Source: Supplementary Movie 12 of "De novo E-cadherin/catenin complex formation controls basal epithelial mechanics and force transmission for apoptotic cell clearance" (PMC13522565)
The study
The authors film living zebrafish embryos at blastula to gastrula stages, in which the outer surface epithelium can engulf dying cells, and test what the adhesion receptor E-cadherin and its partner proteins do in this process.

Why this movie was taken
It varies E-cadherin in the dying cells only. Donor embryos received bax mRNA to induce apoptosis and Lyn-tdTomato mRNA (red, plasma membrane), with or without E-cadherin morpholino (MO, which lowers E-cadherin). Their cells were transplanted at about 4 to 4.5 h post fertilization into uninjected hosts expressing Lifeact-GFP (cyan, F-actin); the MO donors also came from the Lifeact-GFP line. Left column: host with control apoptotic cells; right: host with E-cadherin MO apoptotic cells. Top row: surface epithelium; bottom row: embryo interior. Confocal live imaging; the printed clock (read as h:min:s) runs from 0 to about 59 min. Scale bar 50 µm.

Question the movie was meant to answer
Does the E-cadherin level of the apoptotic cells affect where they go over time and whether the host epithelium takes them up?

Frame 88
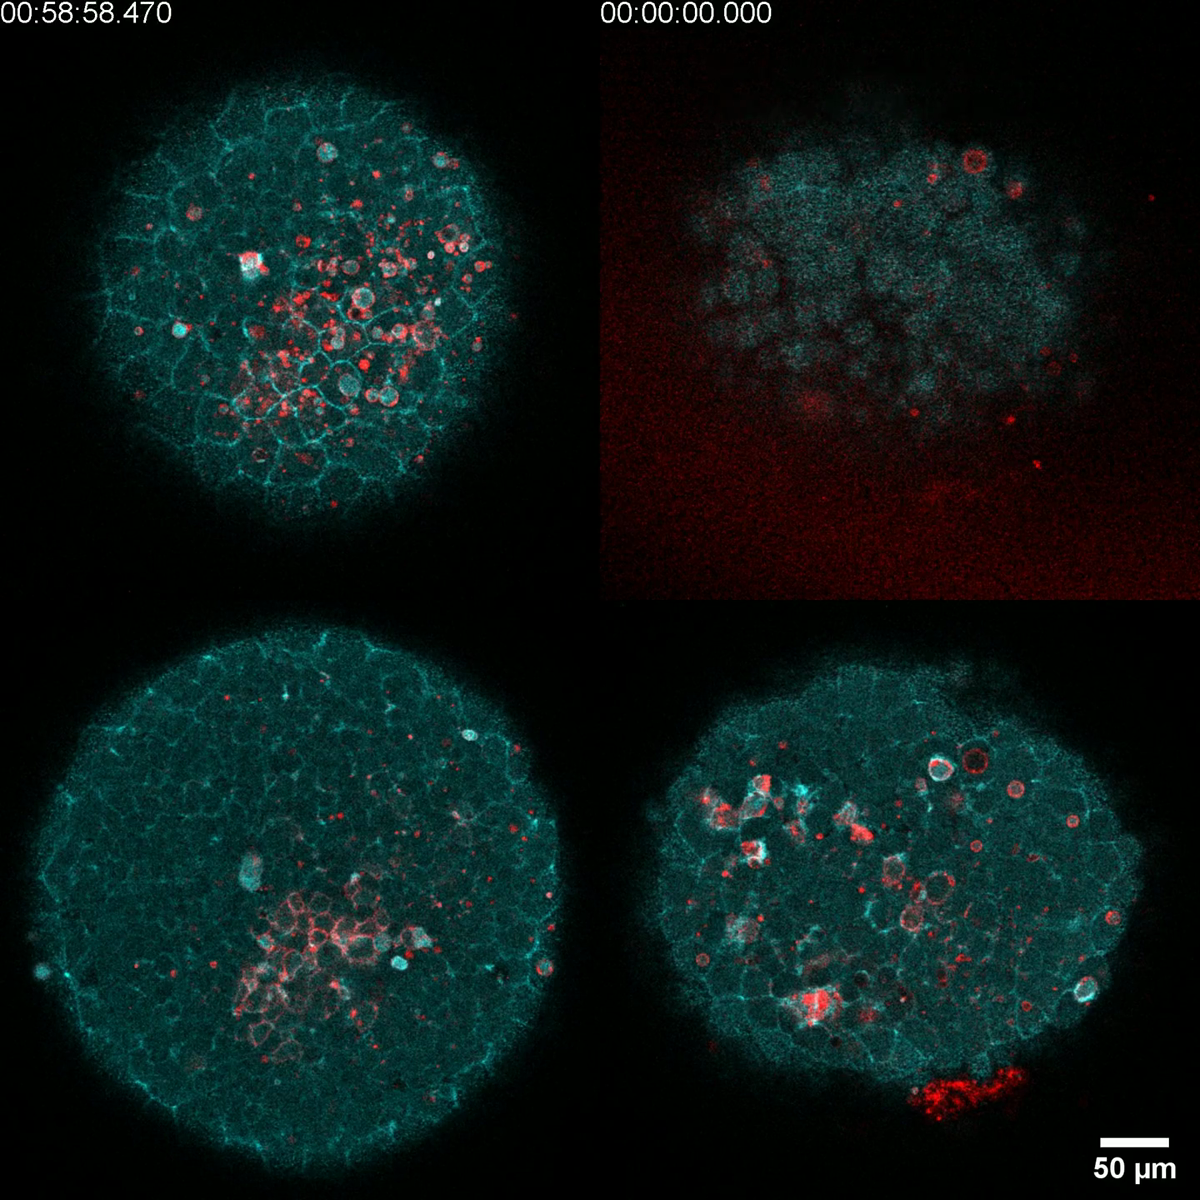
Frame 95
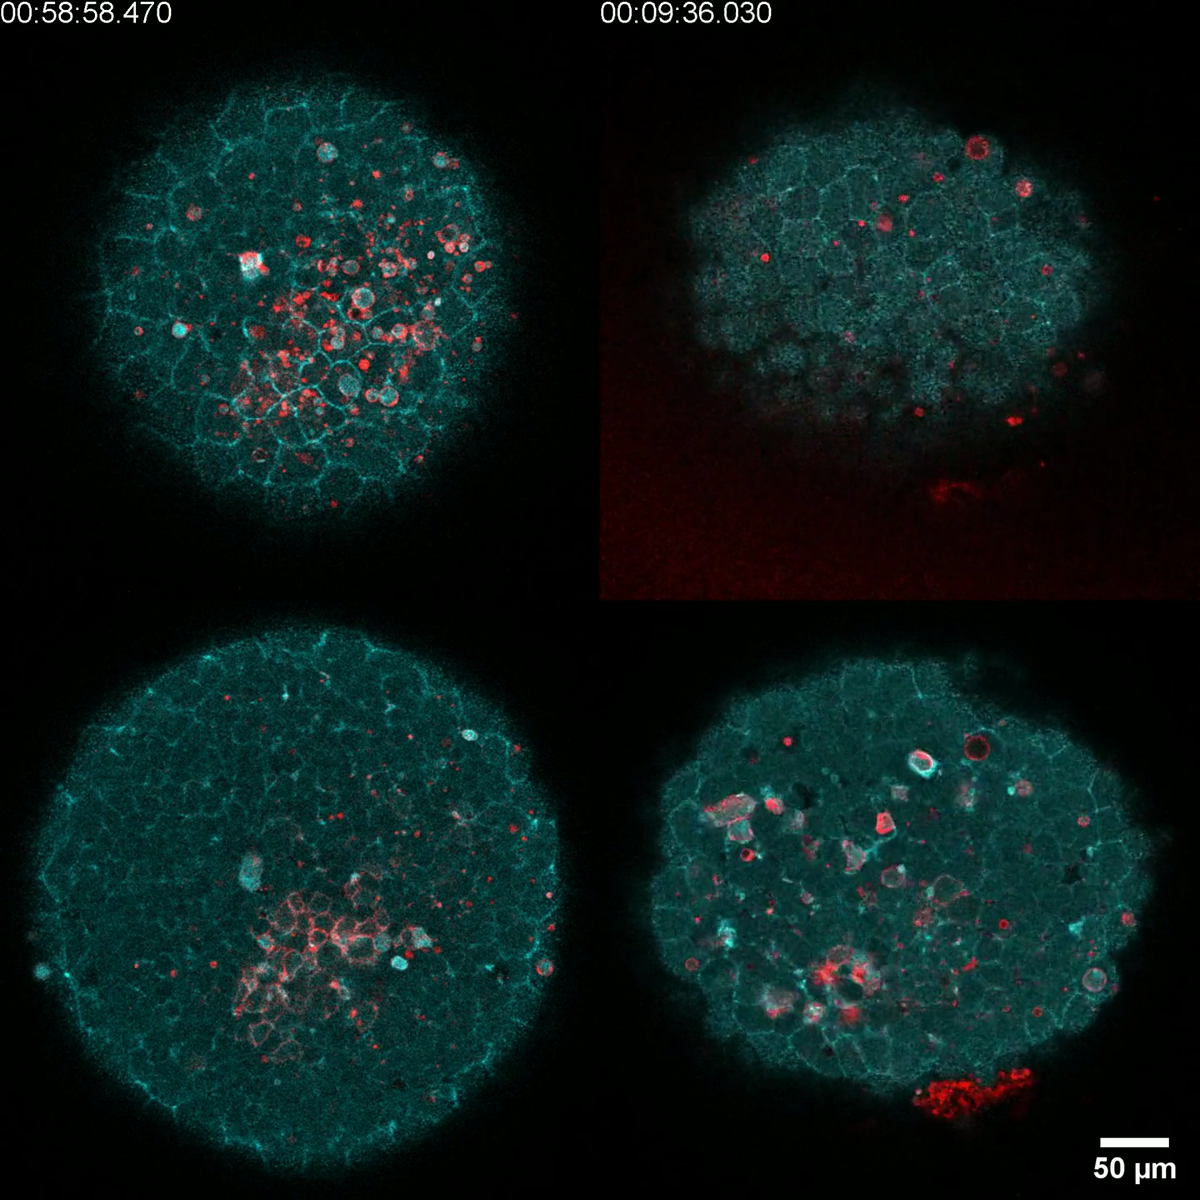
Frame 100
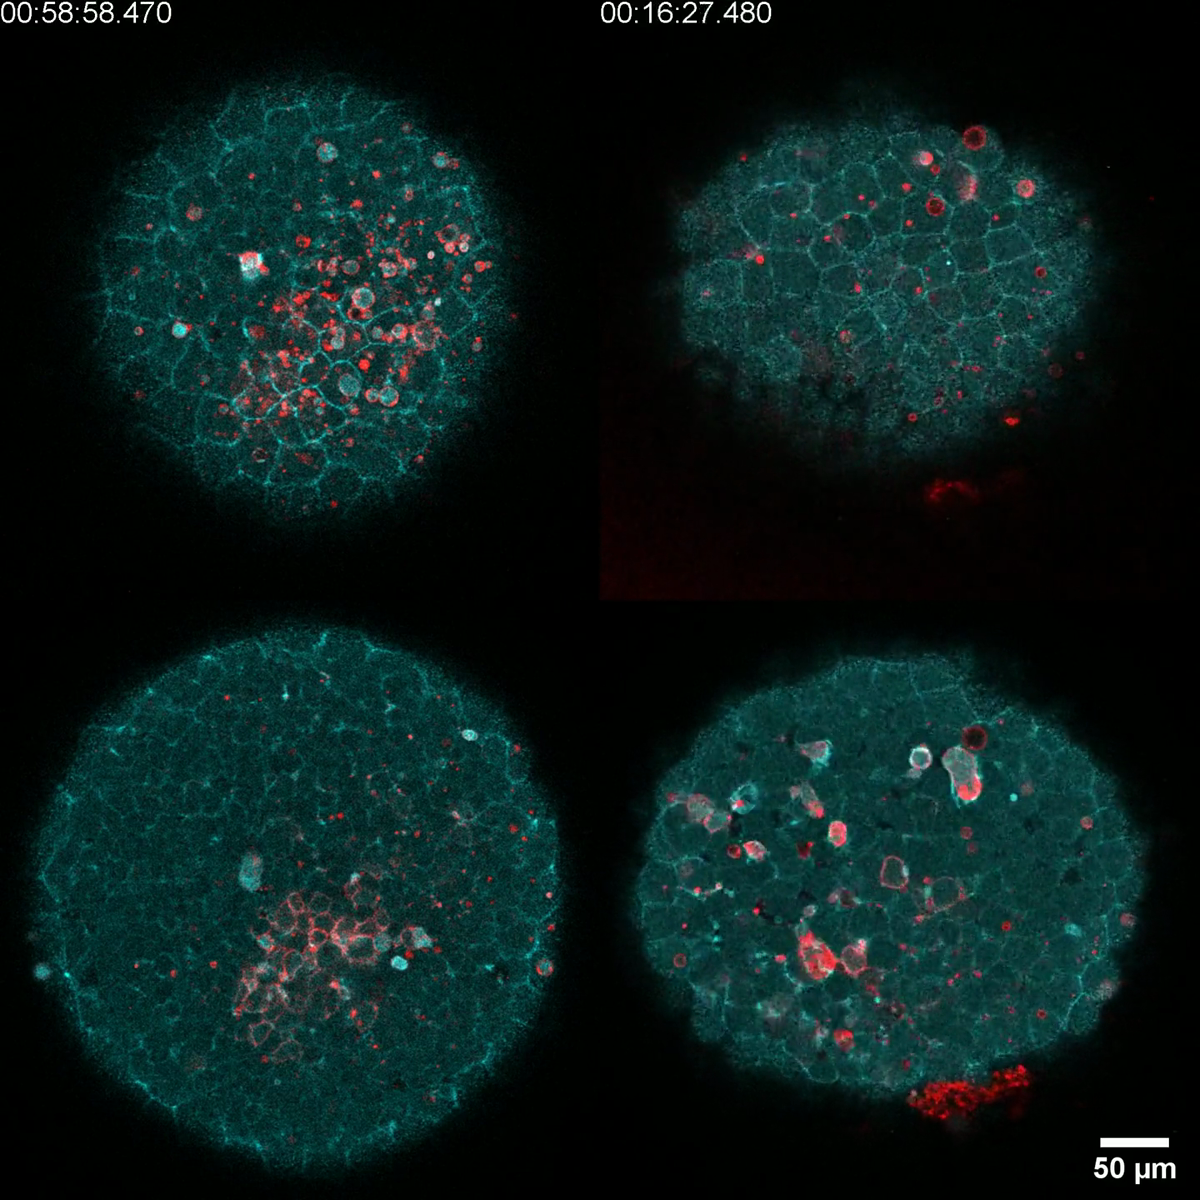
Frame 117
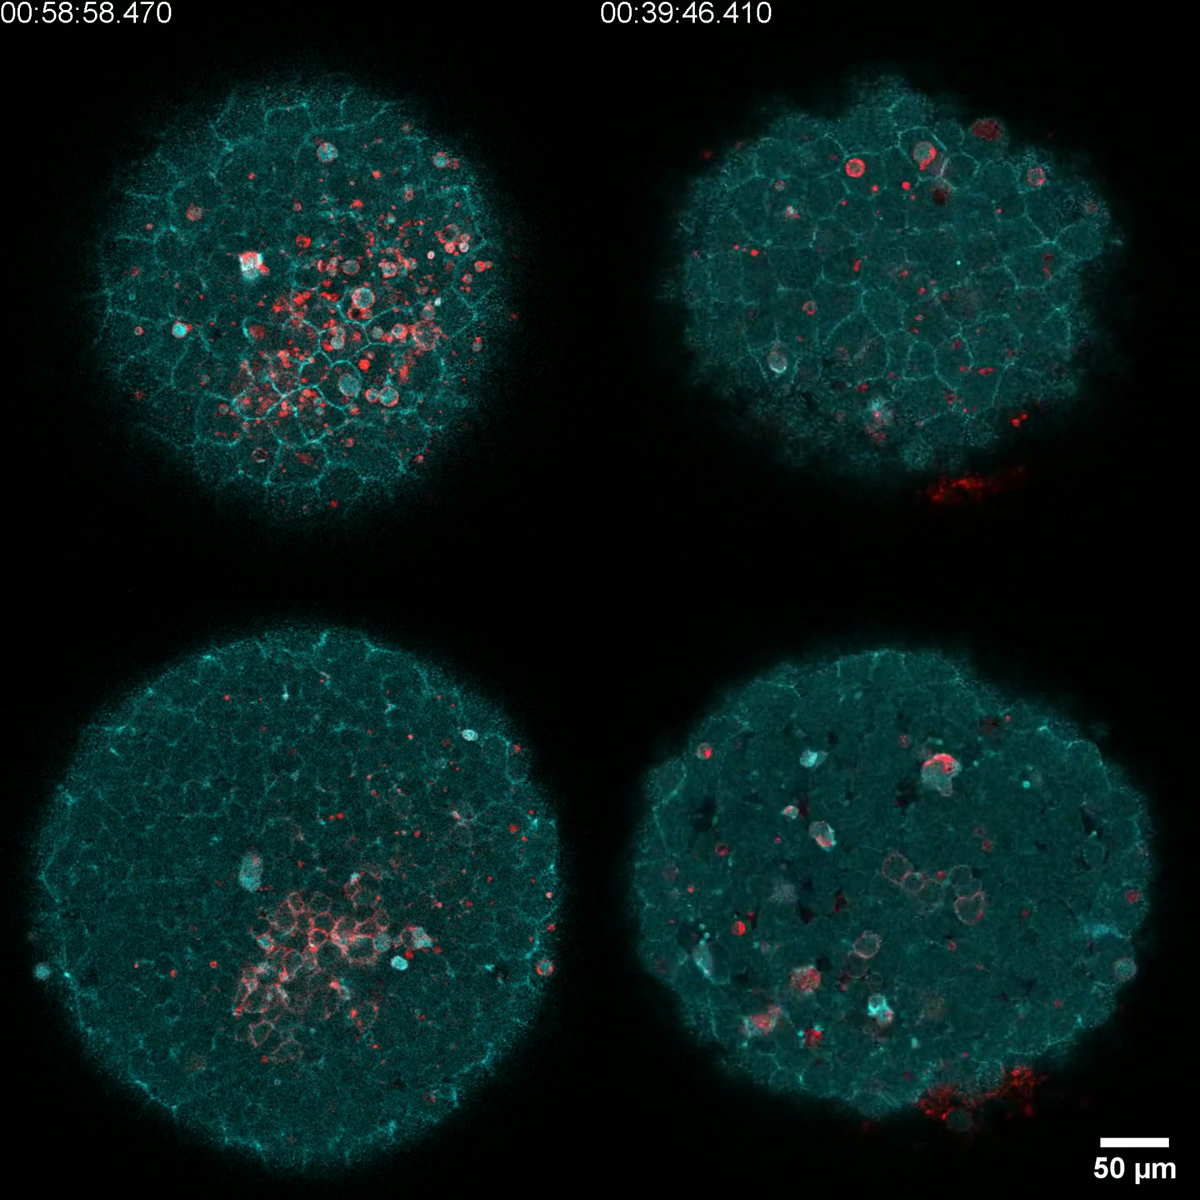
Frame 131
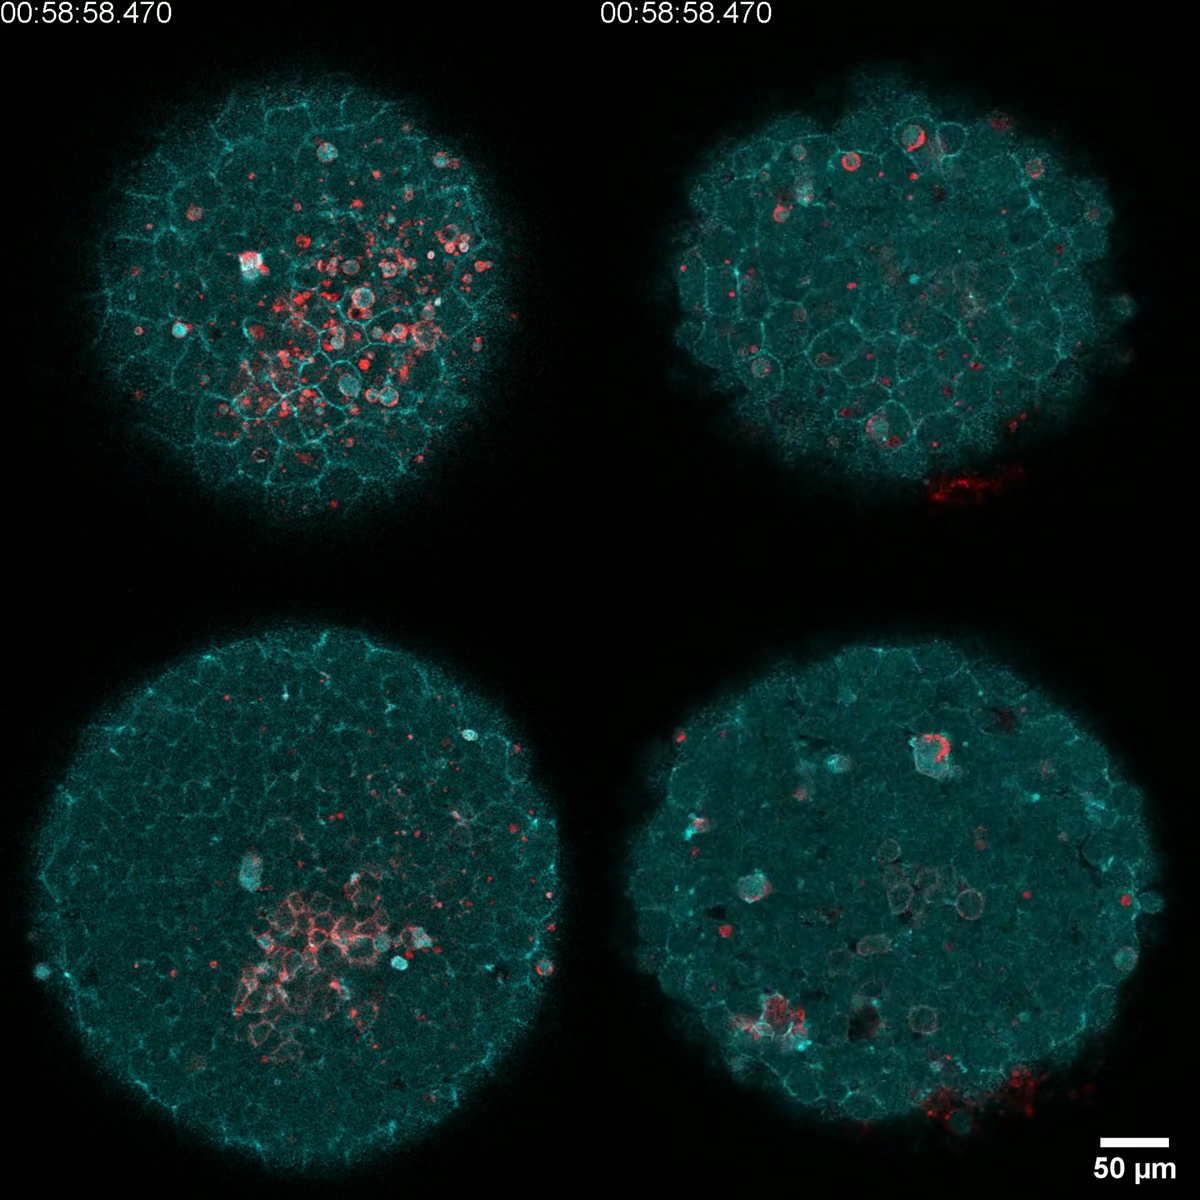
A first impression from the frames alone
Bax-treated MO donor stays polarised and repeatedly moves a membrane-rich cap. Seen: the donor elongates by about 16 min, keeps a strong Lyn-tdTomato cap that changes side, alters shape for over 40 min and does not fragment. Established: weakly adherent early embryonic cells can switch to blebbing motility with folded membrane at the rear. Inference: a cell committed to die may retain, or gain through low E-cadherin, a motile state that carries it around rather than holding it against the epithelium. The cap could instead be an engulfed corpse or apoptotic membrane aggregation.

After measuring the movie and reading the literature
A capped dying-cell transplant shuffles but stays put
One large transplanted cell, meant to be dying and low in E-cadherin, keeps a membrane-rich patch on one side and changes shape for about 45 minutes, but after one short run it goes nowhere, and cells with such patches are just as common when E-cadherin is normal.

What would be needed to show that a dying cell drives itself, namely 3D tracks, myosin and caspase reporters, ROCK inhibition and MO donors without bax, is not available. The mechanism is untested, and the description concerns one cell in one embryo.

That cell is real. It comes into plane at about 12 min, stretches to twice its width by 15-16 min and carries a bright Lyn-tdTomato cap belonging to its own outline. The livelier parts of the description do not survive tracking. The cap swings once to the upper right and remains there (mean resultant 0.90, frames 103-131), with one excursion. The cell makes one run of 4 intervals, peaking at 12 um/min, then covers 137 um of path for 11 um net. Steps are unrelated to cap direction (n=18; permutation p=0.96 before, 0.09 after). Host tissue itself shifts by up to about 3 um per frame during the run, a minor part of it.

Low E-cadherin is not required for the cap. With one rule applied to all halves, strongly capped bodies are 27 of 79 with MO donors, 13 of 36 with control donors and 44 of 112 in control-injected Movie 10; elongated ones are 11, 3 and 21. These are body-frames, not unique cells. A control-donor cell in the same movie also persists and deforms for about an hour. Against this reading, the focal cap is steadier than in tracked controls (0.42-0.58), and a second MO donor makes two fast cap-behind steps before leaving the plane.

What caused the run is open. After large steps the cell has moved away from adjoining actin-rich material (cosine -0.54, n=13, p=0.011), but material present beforehand does not predict direction (0.04, n=10, p=0.73). An epithelial arm, a retraction fibre and the donor's own rear actin all remain possible, since MO donors carry Lifeact.

The paper attributes target motion to epithelial arms. A reviewer raised the self-propelled look and the authors disputed it. Supplementary Fig. 4 shows unchanged maximum speed but slightly higher mean speed for MO donors, p=0.0302, called similar in the text. The nearest opened paper, Ruprecht 2015, already shows transplanted blastula cells, including E-cadherin MO donors with caRhoA, in a polarised amoeboid state. What is left as new is a long-held membrane cap in one bax-treated cell. I read it as an ordinary target deforming in place and give self-propulsion before death about 10% as the novel case.

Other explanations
1. Cell-autonomous stable-bleb or blebbing state (about 0.25). For: elongation with cap behind at frames 99-100; right-edge MO donor's cap-behind steps (n=3); movement away from actin-rich material, as a cell's own rear would give; such cells arise after transplantation, and E-cadherin MO increased dispersal of caRhoA donors in wild-type hosts (PMC4328143). Against: 4 intervals of directed movement in 34; no cap-movement relation (p=0.96, p=0.09); net 11 um in the last 38 min.

2. Host epithelial-arm pushing as the cause of the run: the authors' general account. Not shown for this cell: no arm traced to an epithelial cell, and the 'cyan before' test was null.

3. Bax-resistant or not-yet-dying donor: compatible with any of the above. Smooth Lyn-tdTomato neighbours persist. No death marker; raised Lifeact is the authors' apoptotic sign but MO donors carry Lifeact anyway.

4. Ingested corpse or two bodies (about 0.10). A small ringed body touches the cell at frames 101-102, but the cap is already there at frames 98-100.

5. Focus or drift alone (about 0.05): part of the area loss and of the frame 99-101 displacement, not the cap.

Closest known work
PMC4328143, opened, Ruprecht et al. 2015. Same: transplanted zebrafish blastula cells become polarised amoeboid cells with actomyosin graded to the rear; E-cadherin MO increased dispersal of caRhoA donors in wild-type hosts. Differs: no bax, and directed migration at 8.5 um/min, unlike this mostly confined cell. Left as new: only that a bax-treated MO donor holds a membrane cap on one side for about 40 min (n=1).
PMC13522565, source paper, opened: mobile bax+ targets and MO-donor tracks; self-propulsion raised by a reviewer and disputed by the authors.
PMC7588466 (Grimaldi 2020), abstract only: E-cadherin confines blebs to the front in germ cells.
PMC13213987, abstract only: membrane invaginations at bleb bases.
Hoijman et al. 2021: not opened, known only through the source paper.

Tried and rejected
Separate particle or repeated frames: rejected. Persistent rear cap: no cap-movement relation. MO-specific caps or elongation: not enriched. External push: 'cyan after' significant, 'cyan before' null, so not established. Tissue drift: small except at frames 99-101. The rounded edge cell as a fixed reference failed because the tracker picked up the focal cell; discarded. First tracking run used a wrong scale and crashed; micrometre values discarded (replaced by). Searches for motile bax or dying blastula cells found no direct match.

